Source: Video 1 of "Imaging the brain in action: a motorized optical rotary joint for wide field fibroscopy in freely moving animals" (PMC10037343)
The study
The authors build a motorized rotary joint for a 90-cm optic-fibre bundle attached to a mouse's head, and use it to image the cortex while the animal moves freely.

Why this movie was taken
It shows absolute (raw) fluorescence for three trials whose relative changes are shown elsewhere in the paper. A C57bl6 mouse, whisker cortex (left vS1) stained with the voltage-sensitive dye RH1691, runs along a straight lane with an obstacle, in infrared light. Dye fluorescence (grey) reports membrane potential changes and also bleaches. The joint is locked at a reference orientation during each acquisition. Three panels, left to right: trials #33, #87, #177 of one session. The fine grid is the fibre bundle; the two dark square spots are broken fibre groups. Medial is right, caudal is down. Camera frames are 2 ms apart, 512 per trial (about 1 s); the printed number appears to be the camera frame, so the movie seems to skip frames. Scale bar 500 µm.

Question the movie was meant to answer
How do the position and brightness of the raw image behave within each trial, and how do the three trials compare?

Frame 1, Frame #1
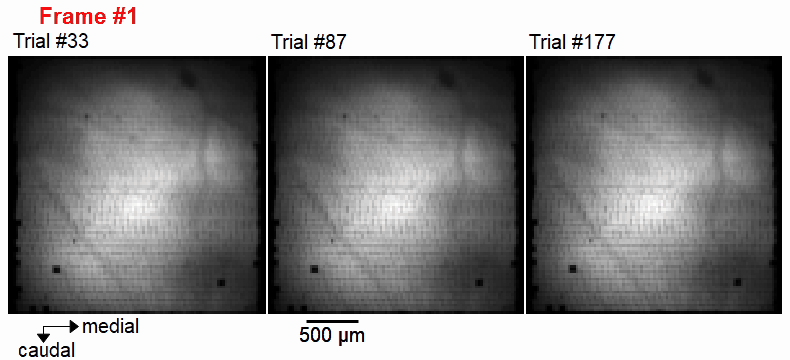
The whisker cortex (left vS1) of a freely running mouse turns touch and whisker movement into activity, which arrives mainly through the thalamus and spreads across neighbouring cortical columns within milliseconds. RH1691 sits in the outer membranes of cells and shifts its fluorescence with membrane potential. In other cortical work, its signal comes mostly from excitatory neurons of layers 2/3 and 5, summed over many dendrites (PMC8206372), and one whisker deflection changed it by about 0.7% (PMC4408844), which would be nearly invisible in this raw view. Bleaching, blood flow and brain movement could be as large, which is why the steadiness of the raw image matters.

At the first frame, the stained cortex is brightest near the centre and weaker toward the edges, probably reflecting uneven illumination and dye uptake more than local depolarization. Dark, smooth lines, one oblique in the caudolateral cortex and one curving on the medial side, are probably surface vessels, which hold little dye and shade the tissue below. They lie in nearly the same places in trials #33, #87 and #177, so the same cortex is in view. The brightest fibres reach the top of the grey scale in all three panels, so equal peak brightness cannot show that the staining lasted. Relative to that peak, the rostrolateral cortex is clearly brighter in trial #177 than in #33.

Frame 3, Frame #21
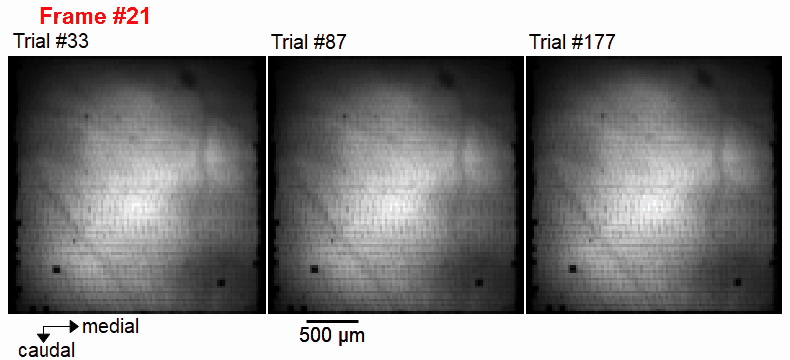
The whisker cortex shows no clear change in fluorescence over most of its area in these 20 camera frames, about 40 ms, in any of the three trials. The exception is slight: the dim rostrolateral margin of trial #87 loses about 1% of its brightness. A steady centre is not evidence of silence: in other work, a single whisker deflection can depolarize its column and spread across much of the barrel field within this time, but the dye's small fractional response would be lost against the bright resting signal.

The oblique caudolateral vessel and the curved medial one keep their positions relative to the broken fibre groups, so the brain is not visibly sliding under the bundle. The fibre groups themselves also stay put, as expected with the joint locked. A running mouse's heart probably completes only about half a beat in this time, so slower pulsation has had little chance to show.

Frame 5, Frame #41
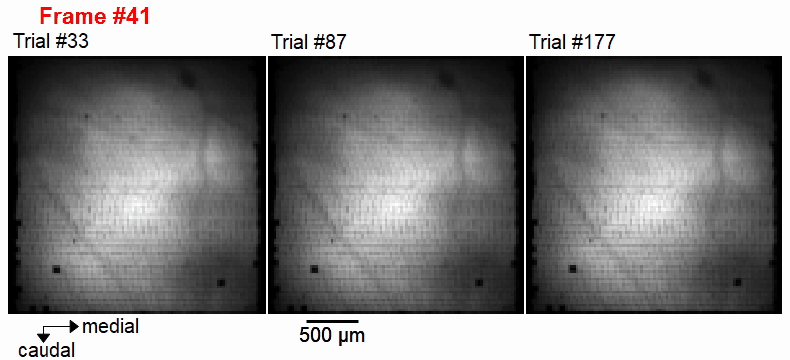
The central whisker cortex again shows no clear change in any trial, although about 80 ms have now passed since the first frame. That is close to one heartbeat in an active mouse and, in other work, roughly one whisking cycle. Blood has therefore probably pulsed through the cortex and whisker input may have arrived, yet neither alters the raw RH1691 fluorescence of the centre by more than a few tenths of a percent. The surface vessels keep their position to within a couple of micrometres, so any pulsatile movement is very small.

The rostrolateral margin of trial #87 regains the brightness it had just lost, rising by about 1.6%. Bleaching cannot do this, because lost dye does not recover; light entering at the margin, fluid over the cortex or a slight tilt could. The brightest central cortex of trial #177 is no dimmer than at frame 21.

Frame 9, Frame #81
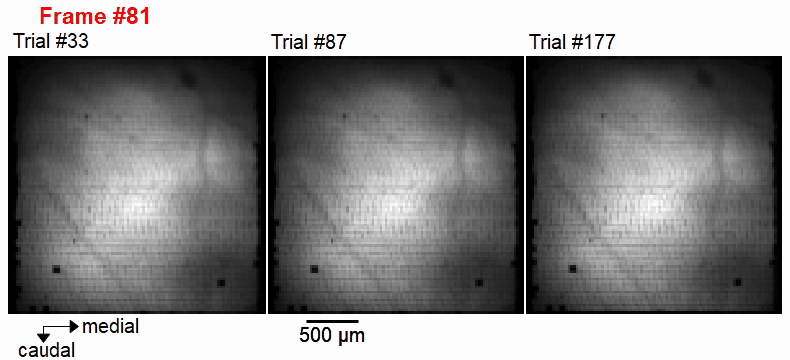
The central whisker cortex holds steady through another 80 ms in all three trials, with no interior patch of raw RH1691 fluorescence brightening or fading beyond frame-to-frame flicker. About 160 ms have now passed since the first frame, long enough, by other work, for a cortical response to a whisker touch to rise, spread and largely decay. A response of the usual small fraction could have done so here unseen.

Only the dim rostrolateral margin of trial #33 changes, brightening by about 1.6%, while the same margin in #87 and #177 barely moves. It brightens as an arc along the edge rather than as a patch the size of a column, so it is probably not depolarization.

This interval also probably covers a good part of a running stride. Footfalls can shift the brain slightly within the skull, but the oblique caudolateral vessel and the curved medial one stay in register with the broken fibre groups. Because the bundle is fixed to the head, this shows only that the brain moves little relative to the skull, not that the head is still.

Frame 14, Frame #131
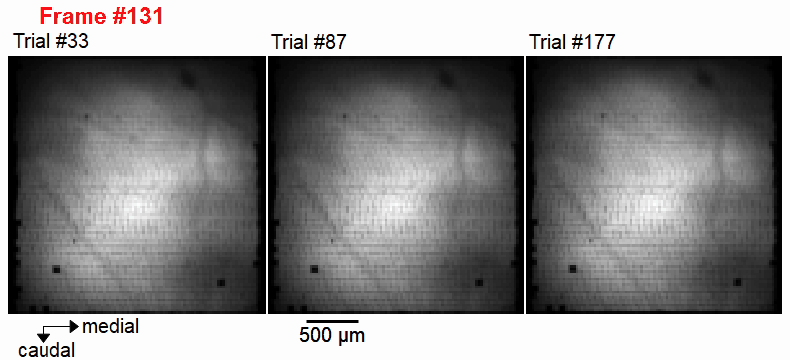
The rostrolateral margin of the whisker cortex now changes most: in trial #33 it first holds its brightness, then loses about 3% between camera frames #121 and #131, within 20 ms. The margin of #87 dims by about 1%, whereas that of #177 brightens by about 1%. The arc keeps to the dim edge of the field and moves differently in each trial, so it is unlikely to be bleaching; stray light, a shifting fluid film or a slight tilt of the cortex is more likely.

The central cortex varies by only about half a percent. About 260 ms have passed, probably two to three heartbeats in a running mouse, yet no rhythmic brightening or change in vessel width stands out there. One likely reason is the dye itself: RH1691 is excited by red light, which haemoglobin absorbs weakly, so in other work the pulse disturbs its signal less than that of earlier, shorter-wavelength dyes. Slower blood-flow responses to neural activity usually take several hundred milliseconds to develop, so they would barely have begun.

The oblique caudolateral and curved medial vessels remain in register with the broken fibre groups.

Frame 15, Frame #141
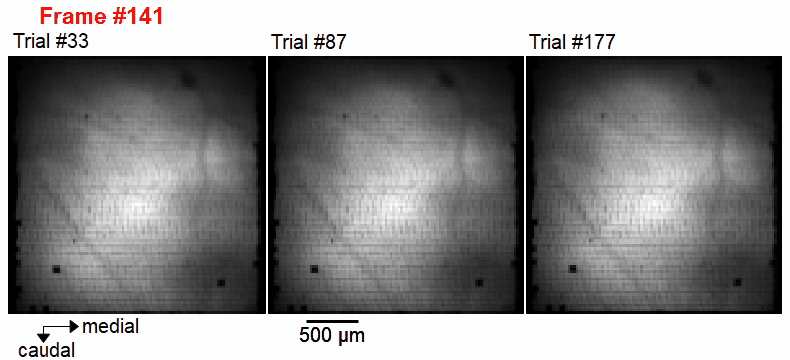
The rostrolateral margin of trial #33 keeps dimming, losing nearly another 2% in these 10 camera frames, about 20 ms, while the margins of #87 and #177 slip by about half a percent. The margin's dimming is larger than the fraction of a percent that a whisker deflection produced in other RH1691 work (PMC4408844) and follows the edge of the field, so it is probably not membrane hyperpolarization.

The rest of the whisker cortex shows no clear change. In other work, 20 ms is enough time for a whisker touch to excite its column and for depolarization to begin spreading to neighbouring columns. Such a response could be under way, but its small fractional signal would not stand out from the resting fluorescence. The slight differences within the bright central cortex of trial #33 follow the fibre pattern and are no larger than flicker.

The oblique caudolateral vessel and the curved medial one stay in register with the broken fibre groups, leaving no sign of a fast jolt of the brain beneath the bundle.

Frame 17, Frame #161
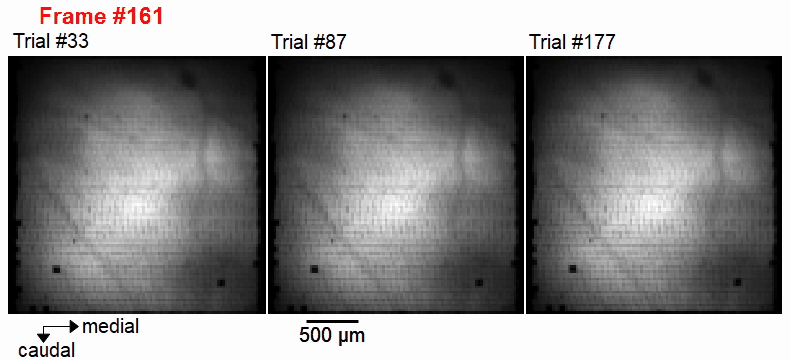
The central whisker cortex shows no visible change in trials #33, #87 or #177 over another 40 ms, which brings the total to about 320 ms, or probably several whisking cycles. In other work, whisking suppresses the large, slow membrane-potential swings of barrel cortex neurons (PMC10263341), leaving smaller, faster fluctuations. If that holds here, spontaneous activity would add even less to the summed RH1691 signal, though this raw view could not show either state.

The rostrolateral margin of trial #33 recovers about 1% of the brightness it had lost, while that of #177 dims by about 1%. Recovery argues against bleaching, and opposite changes in two trials fit something that depends on how the animal moves. The oblique caudolateral and curved medial vessels stay in register with the broken fibre groups, so the brain still shows no visible shift beneath the bundle.

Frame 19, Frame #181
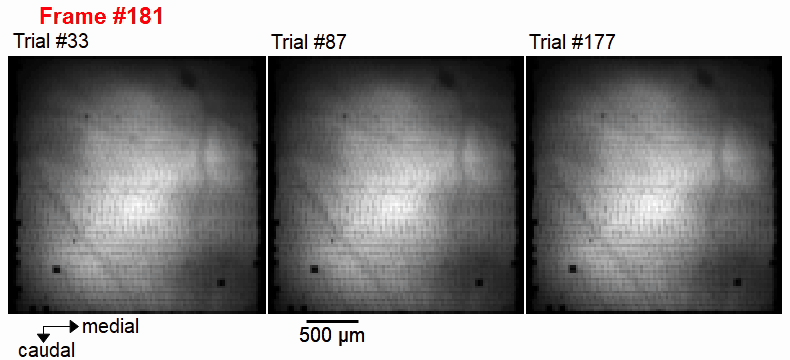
The central whisker cortex shows no clear change in trials #33, #87 or #177 over another 40 ms, about 360 ms after the first frame; the small differences in the brightest part of #177 are no larger than flicker. The rostrolateral margin brightens by about 1 to 1.5% in #33 and #87 and hardly changes in #177.

The steady background also has a cellular explanation. RH1691 probably stains the membranes of glia and silent neurons as well as active ones, and dye bound to membranes whose potential is not changing adds light without adding signal. Even a strong local depolarization would therefore alter only a small part of the total fluorescence.

The oblique caudolateral and curved medial vessels stay in register with the broken fibre groups in each trial, so no visible brain shift has moved different tissue under the fibres.

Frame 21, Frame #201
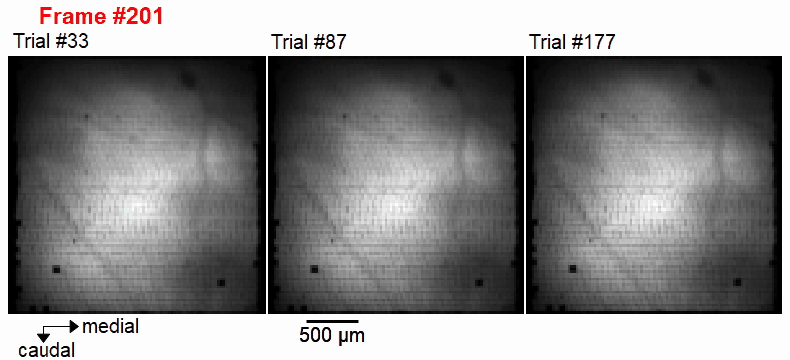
The rostrolateral margin of the whisker cortex dims again over these 40 ms, by about 2.5% in trial #87 and 1.5% in #33, with little change in #177. The centre shows no clear change, about 400 ms after the first frame. Because the margin has now risen and fallen repeatedly, dye loss cannot be its main cause. Nor can the steady centre exclude bleaching: its brightest fibres sit at the top of the grey scale throughout, so an even loss of dye could be hidden by the display.

The oblique caudolateral and curved medial vessels stay in register with the broken fibre groups to within a couple of micrometres. In other work, running moved the hippocampus by a median of about 1.8 µm in head-fixed mice (PMC5327464), so movements of that size could still be present. They would matter most at vessel edges and along steep brightness gradients, where a slight shift could change local fluorescence without any change in membrane potential.

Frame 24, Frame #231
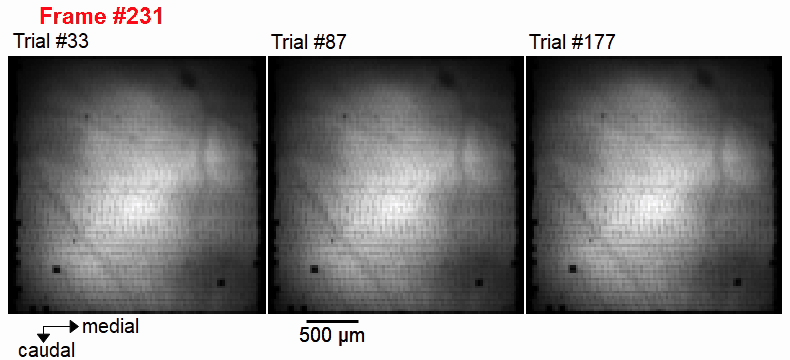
The central whisker cortex shows no clear change in trials #33, #87 or #177 over another 60 ms. About 460 ms have now passed since the first frame, when, in other work, arterioles feeding active cortex may be starting to dilate. The oblique caudolateral and curved medial vessels keep the same visible width and contrast, so no large dilation is under way. That does not rule out a blood-flow response: these vessels could be veins, which widen less and later than arterioles, and early arteriolar dilation would probably be too small for the fibres to sample.

The rostrolateral margin of trial #87 brightens by about 3%, while that of #33 rises by about 1% and that of #177 holds. More blood would usually absorb light and darken tissue, so this brightening does not look like dilation. Both vessels stay in register with the broken fibre groups, so each fibre still appears to collect RH1691 fluorescence from the same tissue.

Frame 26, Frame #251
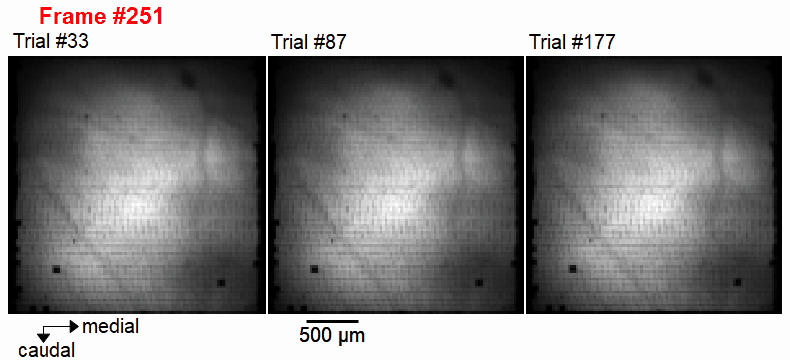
The rostrolateral margin of the whisker cortex dims by about 1.5% in trials #33 and #177 over these 40 ms, and hardly changes in #87. The centre shows no clear change. About 500 ms have now passed, roughly half of each trial. Slight differences in the bright central cortex of trial #33 follow the fibre pattern and stay within flicker, so they do not indicate depolarization.

The oblique caudolateral and curved medial vessels remain in register with the broken fibre groups. This matters for the cortical map: in other work, a mouse barrel column is roughly 200 to 300 µm across, so this field of about 2.5 mm could hold many columns. Any shift within a trial is under a few micrometres, and trial #177 differs from #33 by only about 10 µm, far less than a column. Each fibre therefore probably keeps collecting light from the same column, although the columns themselves cannot be seen in this raw view.

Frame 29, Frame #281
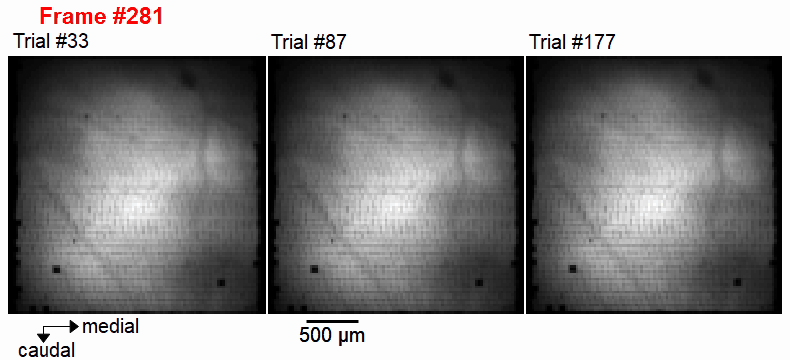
The central whisker cortex shows no visible change in trials #33, #87 or #177 over another 60 ms, about 560 ms after the first frame. Slight differences in the bright central cortex of trial #177 come and go between neighbouring frames, so they are flicker. The rostrolateral margin recovers by about 1.5 to 2% in #33 and #177, and in #87 it dips and returns.

In other work, a touch response in whisker cortex is cut short when the thalamus also drives fast inhibitory interneurons, which quickly limit firing in the excitatory cells. Excitation and inhibition pull membrane potential in opposite directions, so the summed RH1691 signal would report only their small net effect. Such an exchange could be happening here without showing in the raw fluorescence.

The oblique caudolateral and curved medial vessels stay in register with the broken fibre groups, so the brain still shows no visible shift beneath the bundle.

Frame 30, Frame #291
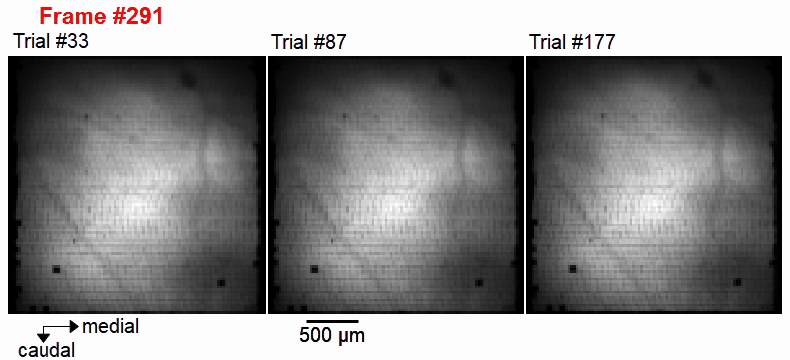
The central whisker cortex shows no visible change in trials #33, #87 or #177 over these 20 ms, about 580 ms after the first frame. Small differences in the bright central cortex of trial #87 follow the fibre pattern, do not spread, and are no larger than flicker. The rostrolateral margin changes by about 1% in opposite directions, down in #33 and up in #87, so its changes are not locked to the start of the trial.

Individual spikes last only about a millisecond and are rarely synchronous across many neurons. In modelling of such recordings, single spikes are not reflected in the dye signal, which is dominated by the longer synaptic potentials in dendrites (PMC8206372). Spikes could be firing throughout this interval without altering the raw RH1691 fluorescence.

The oblique caudolateral and curved medial vessels stay in register with the broken fibre groups, which again argues against a visible shift of the brain beneath the bundle.

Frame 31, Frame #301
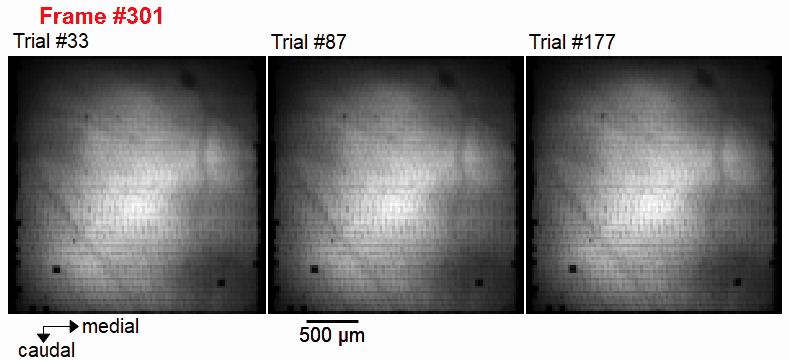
The whisker cortex shows no clear change in trials #33, #87 or #177 over these 20 ms, about 600 ms after the first frame. Slight differences in the bright central cortex of trial #87 follow the fibre pattern and stay within flicker, and the rostrolateral margin moves by less than 1% in any trial.

In other work on barrel cortex, depolarization beginning in one barrel spreads through the upper layers at about 0.03 to 0.06 mm per millisecond in some recordings (PMC8206372) and about 0.1 in others (PMC8490437), so a wave could travel roughly 0.6 to 2 mm within this interval. No front or expanding patch appears in the raw RH1691 fluorescence, but one of the usual small amplitude would be hidden, and frames this far apart could also miss its path.

The oblique caudolateral and curved medial vessels stay in register with the broken fibre groups, so the brain again shows no visible shift beneath the bundle.

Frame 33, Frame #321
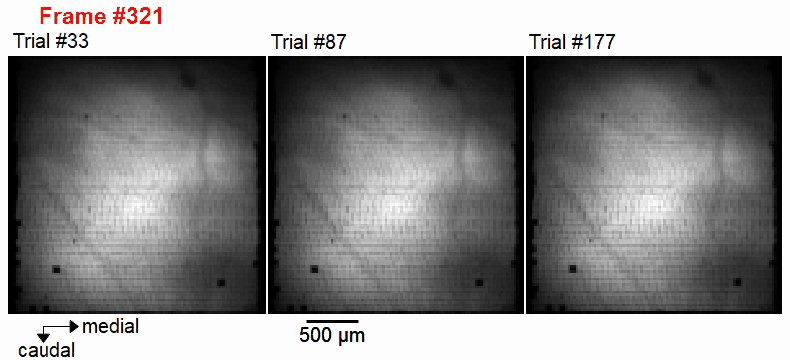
The rostrolateral margin of trial #87 dims by about 2% over another 40 ms, while the margin of #33 brightens by about 1% and that of #177 hardly changes. The central whisker cortex shows no clear change in any trial, about 640 ms after the first frame, so its raw RH1691 fluorescence gives no evidence of depolarization.

A travelling depolarization would be expected to advance: at speeds measured in other barrel cortex work, about 0.03 to 0.1 mm per millisecond (PMC8206372, PMC8490437), it would need some 25 to 80 ms to cross this field. The changing margin does not advance. It stays in a dim arc at the edge of the field and does not invade the centre, although a front of the usual small amplitude could still be hidden there.

The oblique caudolateral and curved medial vessels stay in register with the broken fibre groups, so the brain has not visibly shifted beneath the bundle.

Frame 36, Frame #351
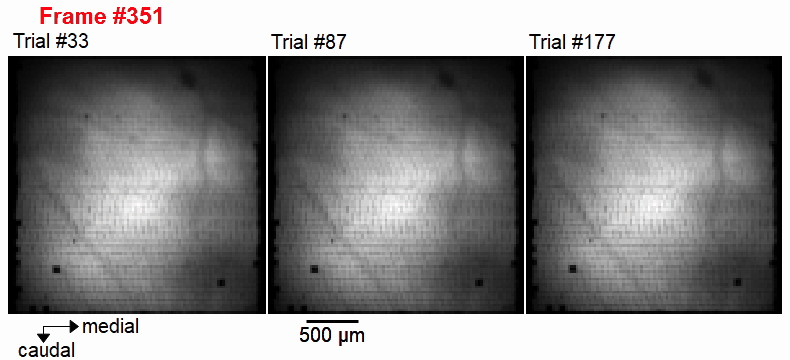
The rostrolateral margin of the whisker cortex brightens in all three trials over another 60 ms, by about 1.5% in #87 and about 1% in #33 and #177. The centre shows no clear change about 700 ms after the first frame, and small differences in the bright centre of #177 remain flicker.

In other work, bleaching happens when excited dye reacts, often with oxygen, and the same reactions can damage the membranes that hold it. Brief, dim illumination limits both. Dye loss would dim the cortex in one direction, so it cannot explain a brightening margin. The steady centre does not show that bleaching is small, because its brightest fibres stay at the top of the grey scale, where an even loss could be scaled or clipped away.

The oblique caudolateral and curved medial vessels stay in register with the broken fibre groups and keep their visible width, so neither brain movement nor a large blood-flow response is evident.

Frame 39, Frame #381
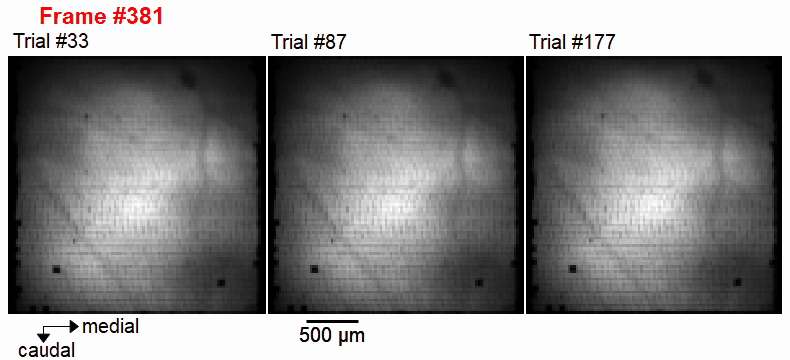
The rostrolateral margin continues to brighten, by nearly 2% in trial #87 and about 1% in #33 over another 60 ms, while that of #177 holds. The central whisker cortex shows no clear change about 760 ms after the first frame.

Enough time has now passed for a blood-flow response to any early whisker input to be under way. In other work, such a response raises local blood volume and changes haemoglobin oxygenation over about a second, altering how much light the tissue absorbs. The margin's slow brightening is a poor match: it follows the edge of the field, not a vessel territory or column, and has repeatedly reversed within tens of milliseconds. In the central cortex any such effect is too small to see here, although it could still distort the late part of a voltage trace.

The oblique caudolateral and curved medial vessels stay in register with the broken fibre groups, so the brain shows no visible shift beneath the bundle.

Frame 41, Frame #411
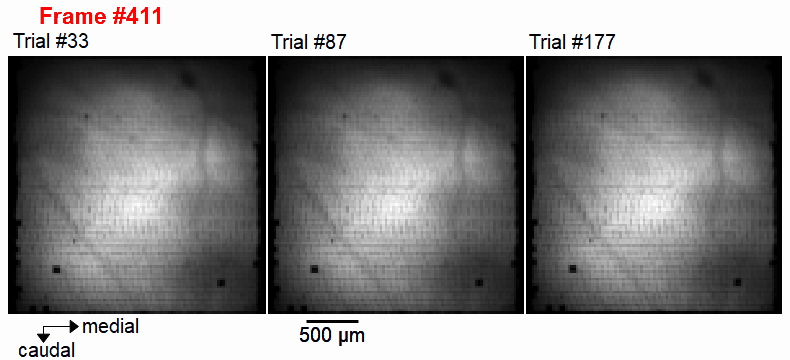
The rostrolateral margin of the whisker cortex brightens further in trials #33 and #87, by about 2% and 1% over another 60 ms, while the margin of #177 ends almost unchanged. In #33 and #87 this extends a rise that has now lasted over 100 ms. The centre shows no clear local change about 820 ms after the first frame. The changing light carries the fine fibre pattern, so it enters through the bundle at the brain end; infrared light from the lane leaking in around the window as the head moves is one possible source, and a fluid film or slight tilt is another.

A running mouse chooses when its whiskers sweep and meet the obstacle, so touch-evoked depolarization probably falls at different moments in each trial. The similar appearance of the three cortices therefore says nothing about whether the neurons responded alike.

The oblique caudolateral and curved medial vessels stay in register with the broken fibre groups, so the brain shows no visible shift beneath the bundle.

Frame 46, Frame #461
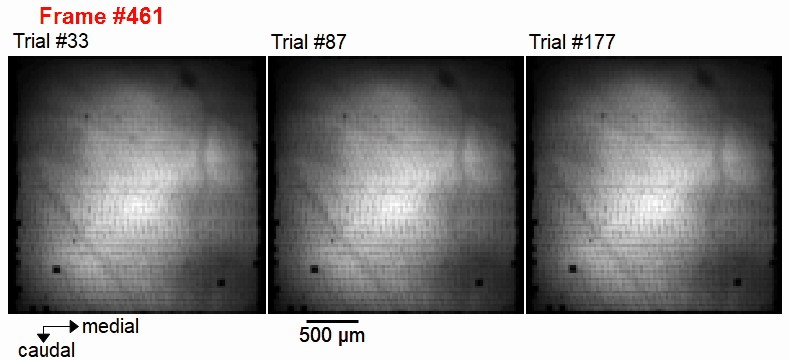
The whisker cortex shows no clear further change in trials #33, #87 or #177 over another 100 ms, about 920 ms after the first frame. The rostrolateral margin of #33 and #87 keeps the extra brightness it gained, and small differences in the bright central cortex of #87 come and go within flicker.

With the trial nearly over, the heart of a running mouse has probably beaten about nine to eleven times. The frames, mostly 20 ms apart, sample each beat several times, so a large pulsation should have appeared as repeated brightening or vessel movement. The centre and vessels show none, and the margin's swings are irregular, without one dominant heart-rate rhythm. A pulse effect of a few tenths of a percent could still match a voltage response. In other work, such effects are often reduced by subtracting trials aligned to the heartbeat, which is harder when a freely running animal's heart rate varies.

The oblique caudolateral and curved medial vessels stay in register with the broken fibre groups.

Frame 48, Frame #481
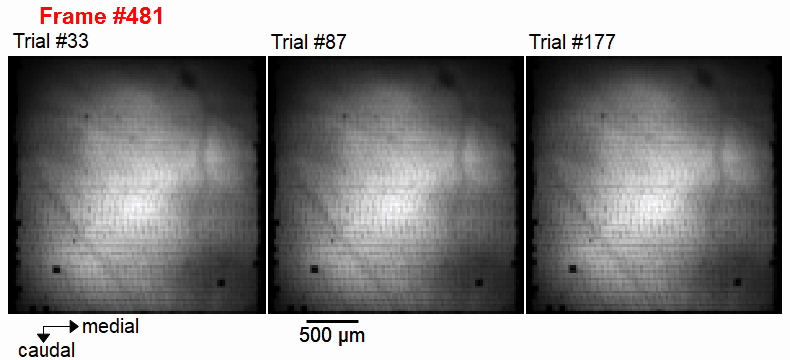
The central whisker cortex shows no visible change in trials #33, #87 or #177 over these 40 ms, about 960 ms after the first frame. The rostrolateral margin of #87 gives back about 1% of its gain, while that of #33 stays bright.

Across a session, dye can be lost by bleaching, by washing out of the membranes or by being taken up into cells, where it no longer senses the outer membrane potential. In other work, RH1691 fluorescence fell by half over a two-hour session (PMC4408844). The equal peak brightness of the three panels does not argue against such a loss here, because the brightest fibres reach the top of the grey scale in each. What can be compared is the pattern: relative to the centre, the rostrolateral cortex is brighter in #177 than in #33 and the medial cortex slightly dimmer, so dye, illumination or stray light was distributed differently.

The oblique caudolateral and curved medial vessels stay in register with the broken fibre groups, so nearly a full second of running has brought no visible brain shift beneath the bundle.

